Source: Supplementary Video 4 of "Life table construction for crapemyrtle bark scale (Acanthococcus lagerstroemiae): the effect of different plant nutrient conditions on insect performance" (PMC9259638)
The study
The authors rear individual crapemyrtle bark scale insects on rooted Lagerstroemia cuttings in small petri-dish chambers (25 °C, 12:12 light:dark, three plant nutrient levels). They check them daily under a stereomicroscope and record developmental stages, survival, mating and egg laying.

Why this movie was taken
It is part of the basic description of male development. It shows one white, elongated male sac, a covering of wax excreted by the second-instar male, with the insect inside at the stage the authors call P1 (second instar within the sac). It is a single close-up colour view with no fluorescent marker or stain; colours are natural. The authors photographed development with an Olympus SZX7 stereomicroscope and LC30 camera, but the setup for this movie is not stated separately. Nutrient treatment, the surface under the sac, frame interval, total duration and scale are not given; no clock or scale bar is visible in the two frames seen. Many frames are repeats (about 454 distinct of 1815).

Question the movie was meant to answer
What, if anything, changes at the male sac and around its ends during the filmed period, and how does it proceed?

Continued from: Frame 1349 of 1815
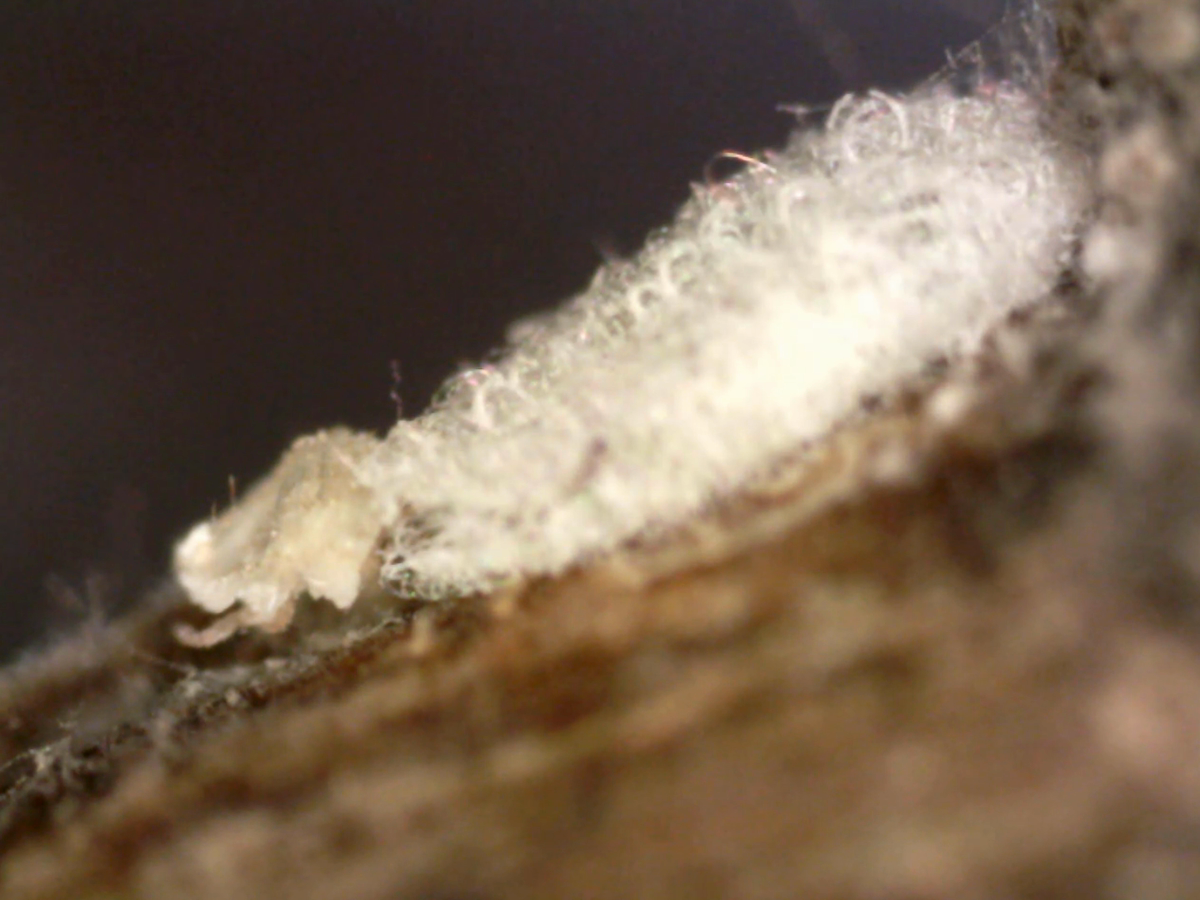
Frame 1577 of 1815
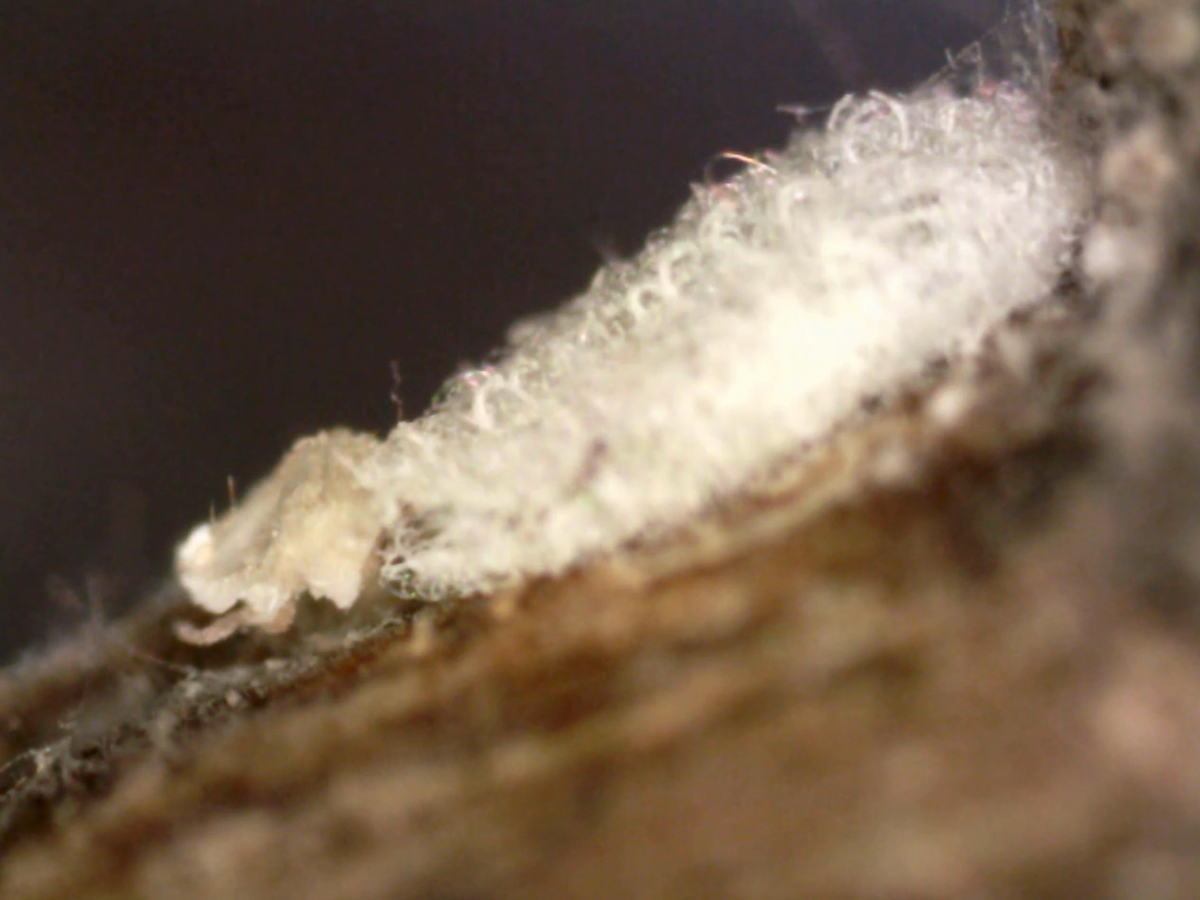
The male shows no sign of movement at the sac's end over this interval. No brown body returns to the gap or shows as moving flecks through the thin felt, the felt keeps its brightness, and the frayed filaments across the lower lip hold still, so he is not pressing on the opening from inside.

The old skin keeps its central crease, bristles and dangling tan strip, and only sinks by about another pixel, roughly 0.1% of the sac's length. It neither slips outward nor is drawn back in, so no strong pull is acting on it beyond its own weight or slow drying. It probably hangs by its contact with the upper felt, although a slack link to him remains possible. The opening rest also lasted for hundreds of frames before he became active, so this rest does not show that he has finished. Final release of the skin has still not been seen.

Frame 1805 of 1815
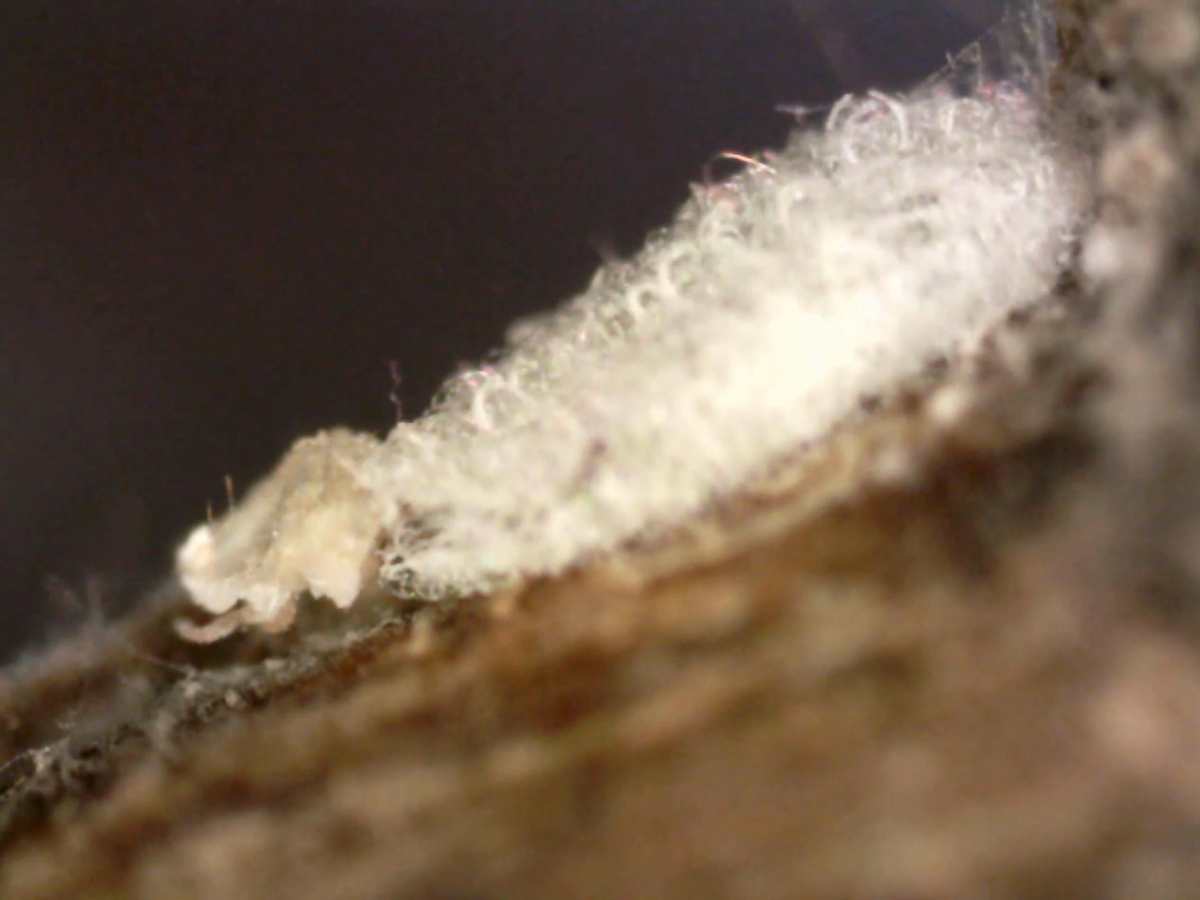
The male remains quiet through the last stretch of the movie, and nothing more is pushed out or drawn back. The old skin keeps its crease, bristles and curled tan strip, still touching the upper felt, and settles by only about a pixel more. No brown body returns to the gap, the felt keeps its brightness, and the filaments across the lower lip stay unbent.

Taken together, the movie shows a rest; a first bout in which he pushes his rear to the opening; a retreat deep into the sac; the arrival of a pale, emptied skin at the exit; a bout of abdominal thrusting and bending that works it out; and a final withdrawal. This agrees with the authors' description of a second instar moulting and pushing its exuviae out of the sac. Expelling the skin would clear the cramped chamber while he stays sheltered. He is therefore at or just past the moult that ends P1 and begins the prepupa. The splitting of the skin took place out of sight, and the skin is never seen to drop.

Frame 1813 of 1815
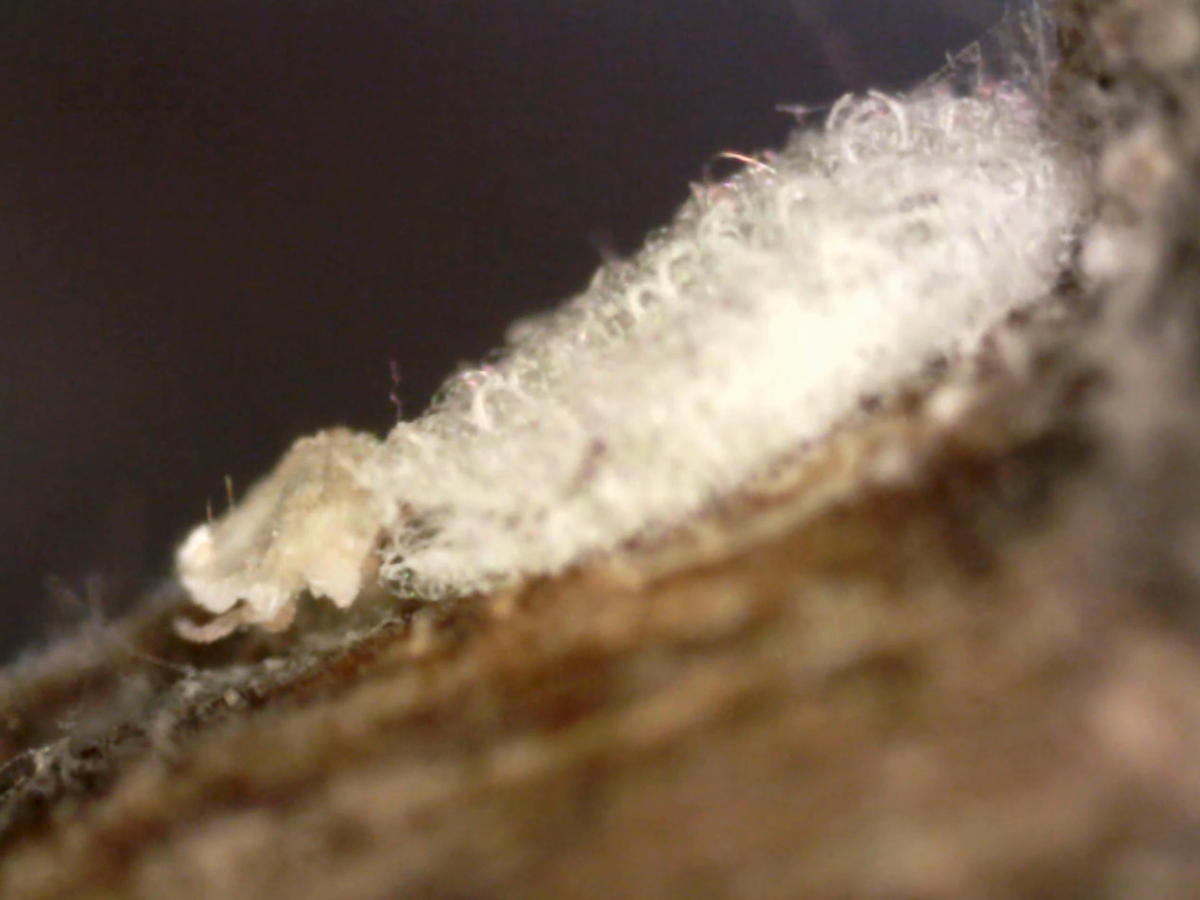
The male stays quiet to the end, and neither he nor the crumpled mass moves detectably over these last few frames. The bristles, central crease and curled tan strip hold their places, no brown body returns to the gap, and the frayed filaments across the lower lip remain unbent. So short an interval, with many repeated frames, adds almost nothing about how long he rests; it shows only that the movie closes with him withdrawn and the mass still touching the upper felt.

The interpretation therefore stands: he most likely worked an old skin out through the sac's opening by abdominal pumping, then retreated into shelter. The skin's final drop, any link still holding it to him, and the stage he has reached inside remain unseen. Later footage of the mass falling free, or opening the sac to examine him, would settle these points.

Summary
The male crapemyrtle bark scale lives hidden in a wax sac that he secreted as a second instar, and here he pushes his old skin out of it. The authors describe the movie as this moult, and its features agree. He showed no detectable activity up to about frame 229. From about 257 his dark body moved toward the free end, and by 365 a white-tipped brown rear protruded. Between about 577 and 613 he withdrew it deep into the sac. A pale mass then slid to the opening (about 681) and stood out as a blunt wedge by 741, probably the emptied rear of the skin. By about 977 his body had returned behind it. Until 1121 he extended, bent and withdrew his abdomen repeatedly, so the skin filled, crumpled and swung, trailing a limp tan strip. Body-wall muscles working against internal pressure would explain such quick reversals. He then retreated, and the skin sagged very slightly to the end. Frame interval is unknown, so real durations cannot be given.

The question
The movie answers most of it. Material crosses only the free end: closed with a small projection (frame 1), brown rear out (365), empty gap (649), pale wedge (913), abdomen driving a crumpled skin (1077), abdomen withdrawn (1121), and a limp skin left outside (1813). The sac's outline elsewhere hardly changes, but the felt's brightness does. When he is at the opening the free end darkens and the attached end brightens, and this reverses when he retreats. The process runs as rest, first thrust, deep retreat, expulsion by pumping, then retreat.

Bristles, sleeve-like filling and a hollow face identify the mass as a shed skin, in line with the authors' description. The splitting of the old skin, its final release and the stage inside are never seen, so the prepupa is inferred.

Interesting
First, rows of pale dots cross the exposed abdomen, from about frame 997 and clearest around 1045 and 1077. A freshly moulted second instar in the authors' first movie shows similar segmental rows. They could be wax at pores, setal bases or glinting raised points on the new cuticle. Confidence is low to moderate; slide-mounting or scanning electron microscopy of freshly extracted males would test it.

Second, the felt reports body position. Over frames 437 to 541 the free end was about 13 grey levels (of 255) darker than at the start and the attached end about 5 brighter, while bark and background changed by less than 0.5. The retreat near 600 may be when he pulls his abdomen out of the old skin, before returning to push it out. I am confident of the timing, less of this cause; infrared or micro-CT imaging could follow him inside.

Third, the opening yields to thrusts, yet the lower loops largely persist and frayed filaments spring up after withdrawal (1121). The exit may be an elastic wax valve that limits drying and attack; in scale insects adult males leave such covers backwards (PMC3890662), so it may serve twice. This is speculative, since the upper side stays propped by the skin. Probing empty sacs, and comparing water loss and predation with intact or cut openings, would test it.

